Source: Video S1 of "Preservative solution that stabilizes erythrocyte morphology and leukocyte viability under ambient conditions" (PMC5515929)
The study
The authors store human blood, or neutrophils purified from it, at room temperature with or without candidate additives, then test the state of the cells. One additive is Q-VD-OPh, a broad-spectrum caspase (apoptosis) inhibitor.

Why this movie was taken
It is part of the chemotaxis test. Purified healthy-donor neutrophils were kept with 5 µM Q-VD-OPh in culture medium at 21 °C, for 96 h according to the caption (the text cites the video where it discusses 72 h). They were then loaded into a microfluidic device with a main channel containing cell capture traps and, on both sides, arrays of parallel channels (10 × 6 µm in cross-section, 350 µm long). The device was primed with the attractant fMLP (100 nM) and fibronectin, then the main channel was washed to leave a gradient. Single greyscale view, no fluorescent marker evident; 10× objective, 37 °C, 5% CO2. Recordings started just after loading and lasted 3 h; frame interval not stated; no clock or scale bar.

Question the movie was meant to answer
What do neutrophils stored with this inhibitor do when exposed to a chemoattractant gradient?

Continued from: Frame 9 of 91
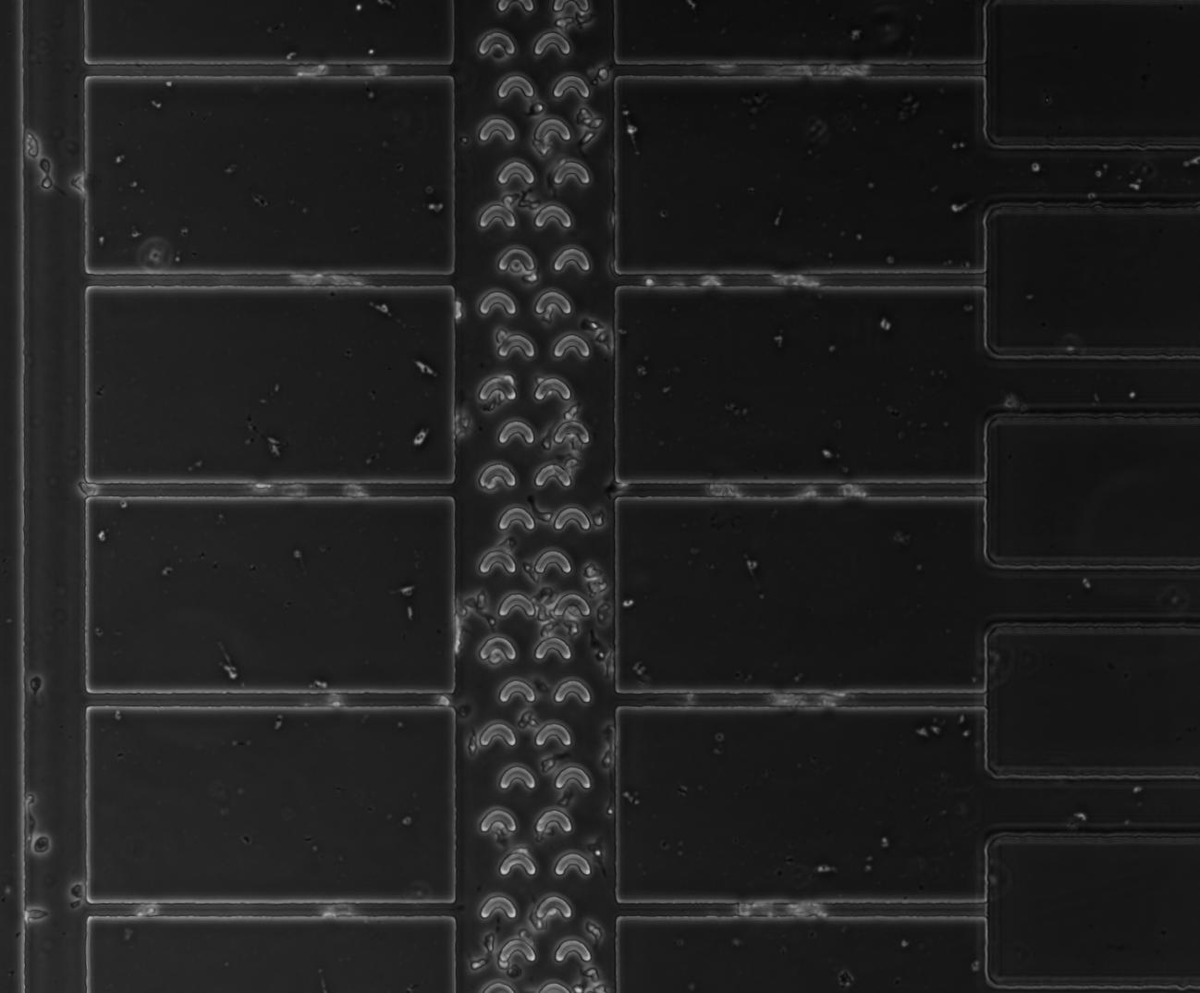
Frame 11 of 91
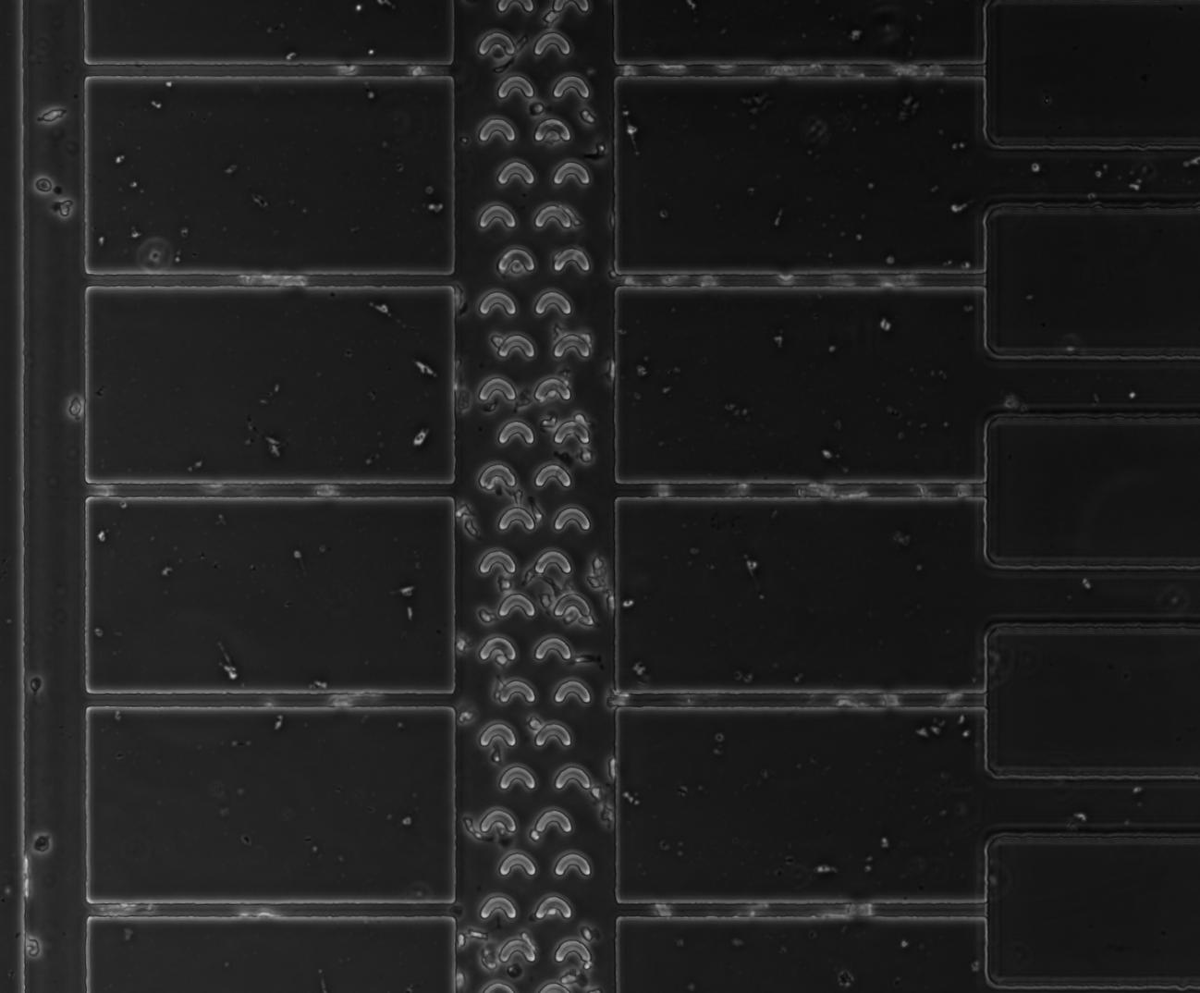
The stored neutrophils now behave differently on the two sides: outward traffic grows in the right-hand array, while cells on the left stall, advance or even turn back. Right-hand files lengthen as new cells enter, and most leaders travel at roughly 20 to 29 µm/min, with even frame spacing. The train I described as gathered behind a slow leader has sped up and spread apart, so that leader's slowness was a passing state, not a fixed motor limit. The file below remains slower, near 11 to 16 µm/min.

In the uppermost left-hand channel, both cells retreat about 35 µm toward the main channel while keeping their spacing, the first clear reversal. They kept repolarizing ability but lost outward bias, perhaps through a flattened local gradient, FPR1 desensitization or a pressure difference; the movie cannot separate these. Two channels below, a cell lies just inside the outlet while the three cells that came from the main channel are still farther in, so it is probably an outer-channel cell probing again; its direction counters the outward traffic.

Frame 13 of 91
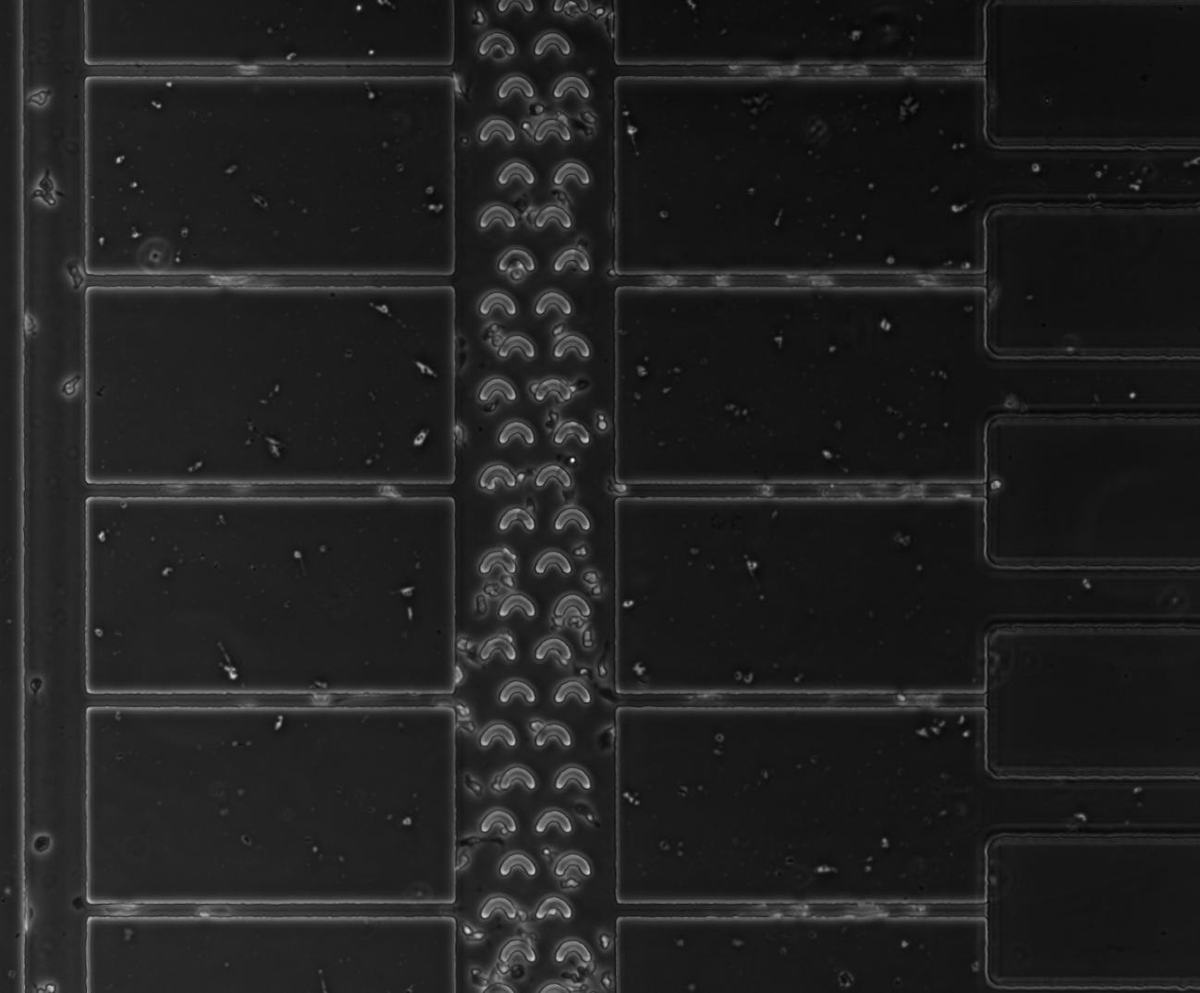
The stored neutrophils are now completing the right-hand course while fewer enter the uppermost channel behind them. Three right-hand leaders have gone from the ends of their channels, presumably having exited, and a cell sits just beyond one outlet. The uppermost right-hand file has moved on, leaving its first 100 µm empty; perhaps the readiest migrators have left, or the gradient near that mouth is fading.

In the lowest right-hand channel, the rear cell sprints at nearly 40 µm/min to a cell lingering mid-channel. In the next interval a cell emerges ahead of that spot at about 27 µm/min while another stays there, so the runner apparently squeezed past; if the two instead exchanged roles, contact freed the lingering cell. Either way, traffic is not plugged.

On the left, direction is labile. In the uppermost channel, one retreating cell has turned outward again at roughly 20 to 28 µm/min, while its partner has vanished, probably back into the main channel. My earlier "lost outward bias" was therefore too strong: at least one cell lost it only temporarily. Two channels below, the innermost cell now backs up about 60 µm. Opposite turns in separate channels suggest local repolarization rather than array-wide flow, though channel-specific pressure remains possible.

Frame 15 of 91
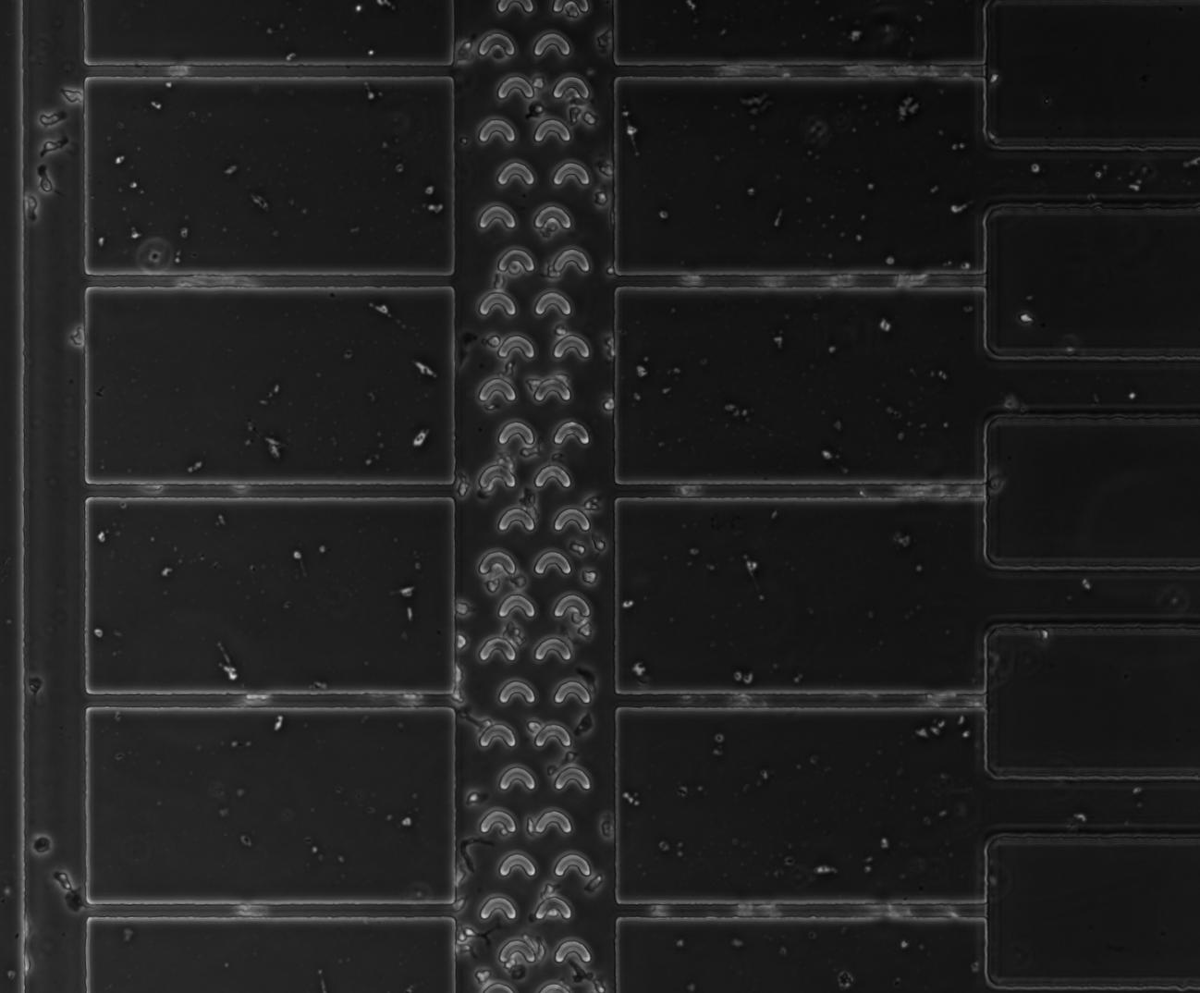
The stored neutrophils are still answering the gradient on the right: new cells have entered at least three channels there, one advancing about 30 µm/min with even frame spacing. Recruitment is therefore not running out; entry seems to come in waves, perhaps as each cell polarizes and finds a mouth. The fourth right-hand train nears its outlet, while the second's front barely progresses.

On the left, neighbours sharing a channel choose opposite directions. In the lowest, the leader has apparently exited into the outer channel, yet its follower turns back about 40 µm. Two channels above, the retreating cell backs out completely while the outermost creeps outward. Such divergence is difficult to attribute to flow through the channel and favours cell-by-cell repolarization, perhaps in a shallow gradient.

In the left outer channel, about five cells now line up near the uppermost outlet. Residual fMLP or a neutrophil-released signal such as LTB4 could draw them, but chance crawling remains possible.

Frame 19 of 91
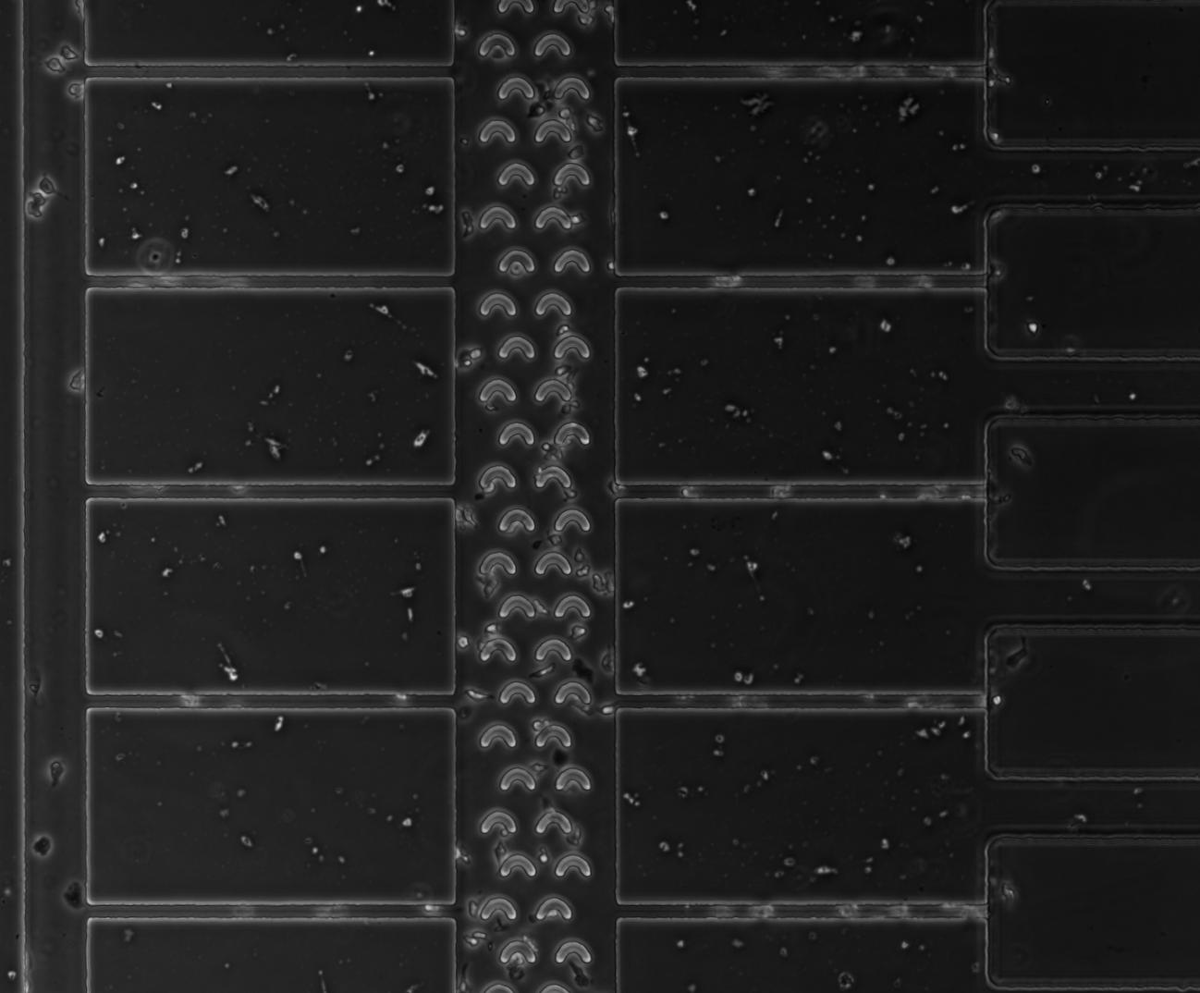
The stored neutrophils on the left advance in three channels but return in another, with very unequal drive. In the uppermost, the cell that had retreated and then turned outward slows from about 25 to under 12 µm/min, with even frame spacing, reaches its outlet and is probably one of those just beyond it. Its reversal was therefore recoverable, not a sign of failing polarity or permanent FPR1 desensitization. Leaders in the second and fourth channels creep at about 6 to 8 µm/min, and the fourth's apparently passes a fainter, nearly still cell, so a stalled neighbour need not block the way. In the lowest, the follower that had turned back continues about 85 µm farther toward the main channel.

On the right, recruitment continues: in the third channel a newcomer follows the rear cell and another waits at the mouth. About ten cells now lie beyond the outlets, several of them flattened in the lower compartments; they probably emerged from the channels and kept crawling.

The five cells lined up in the left outer channel have broken into smaller groups, which weakens the idea of a persistent LTB4 or fMLP focus there.

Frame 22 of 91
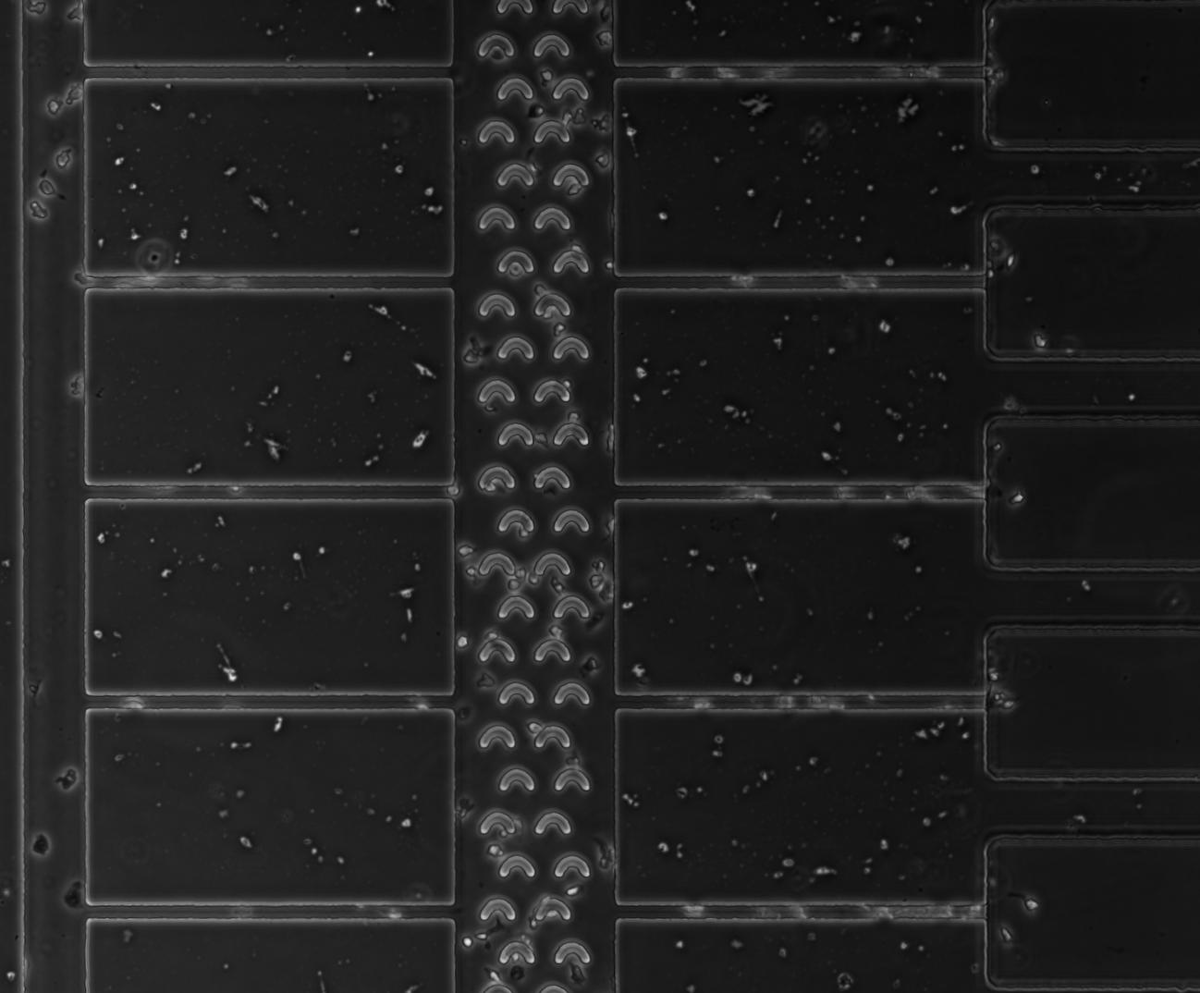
The right-hand array still draws in stored neutrophils and delivers them through to the far side, so fMLP guidance, or another lasting bias, is still effective there. New cells enter the first, third and fourth channels, and more cells appear just beyond the outlets, probably newly emerged. The second channel shows two kinds of cell side by side: residents that creep only a few µm/min, and runners near 20 µm/min with even frame spacing, one leaving at the outlet and another apparently passing a resident. The channel is evidently wide enough, or the cells soft enough, for that.

On the left, movement is tentative or homeward. At the third mouth a cell pushes in, slips back to the corner and lingers. In the lowest channel the returning cell has worked back to roughly 60 µm from the main channel. The fourth channel's leader keeps creeping outward near 8 µm/min, while the cell behind it shifts toward the main channel. A shallower gradient on this side could explain such hesitation, but back-pressure could too.

In the main channel, cells regroup around the mid-level traps, so clustering recurs; a neutrophil signal such as LTB4 is possible, but so is chance crowding.

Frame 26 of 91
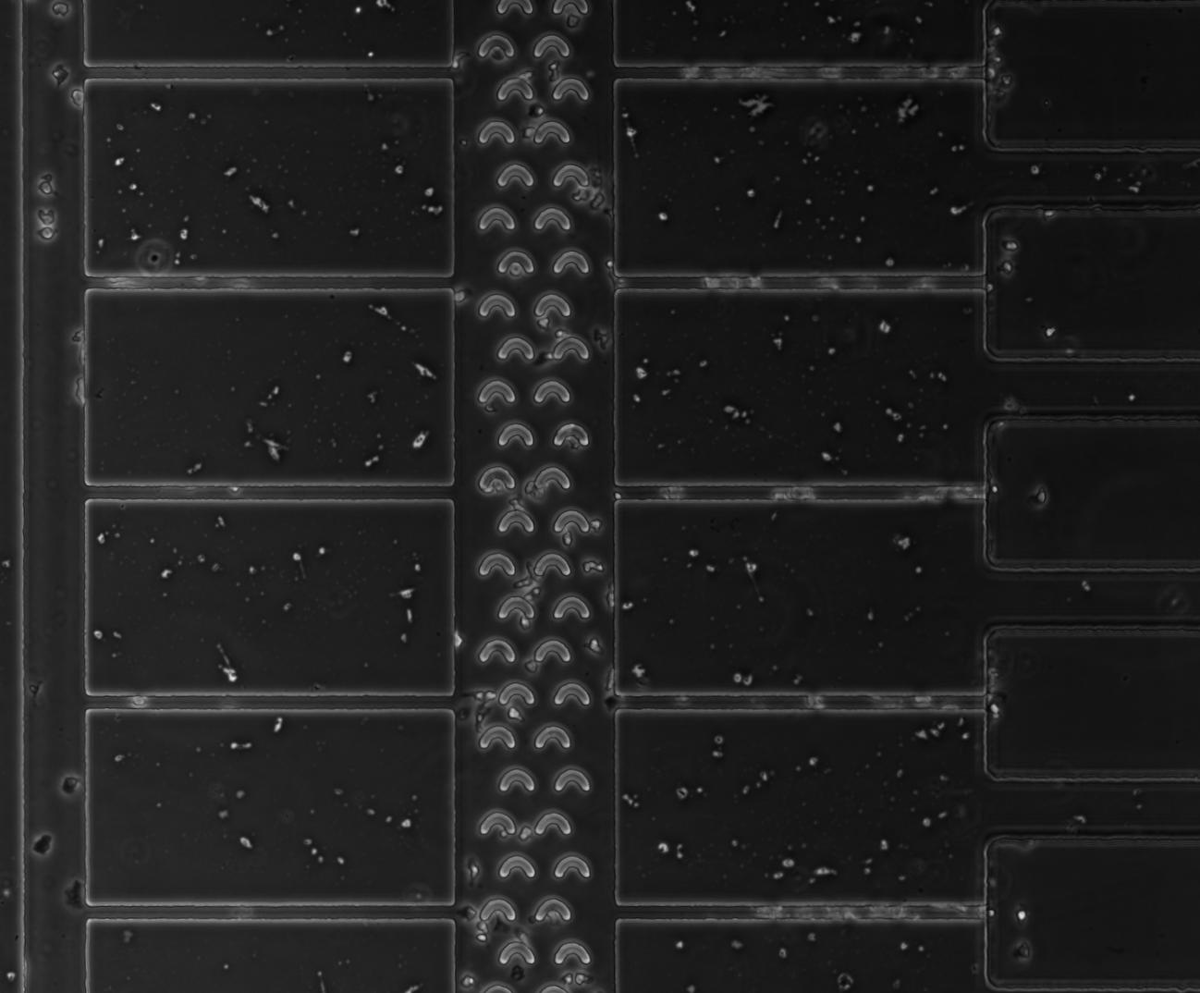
The two arrays still differ: on the right the stored neutrophils keep entering and advancing, whereas on the left they turn back. In the right third channel, one cell enters and runs outward at roughly 28 µm/min with even frame spacing, and another follows. So even now, newly recruited cells can reach full speed. The first channel's leading cells reach its outlet, and the fourth's front cells approach theirs. The lowest train has compacted outward without fresh followers at its mouth, so supply differs between channels.

On the left, the fourth channel's creeping leader comes right up to its outlet, then reverses within a frame and is already about 40 µm back. The cell near that channel's mouth and the returning cell in the lowest channel both back out into the main channel, and cells then gather around the fourth mouth without committing. A leader turning at the very end of its course suggests that the fMLP gradient there has flattened or that the outer channel no longer attracts it; in neutrophil-like HL60 cells in straight channels, weakly polarized cells reorient most easily (PMC8595366).

The mid-level trap group breaks up and re-forms elsewhere within a frame or two, more like roaming encounters than a stable, LTB4-driven swarm.

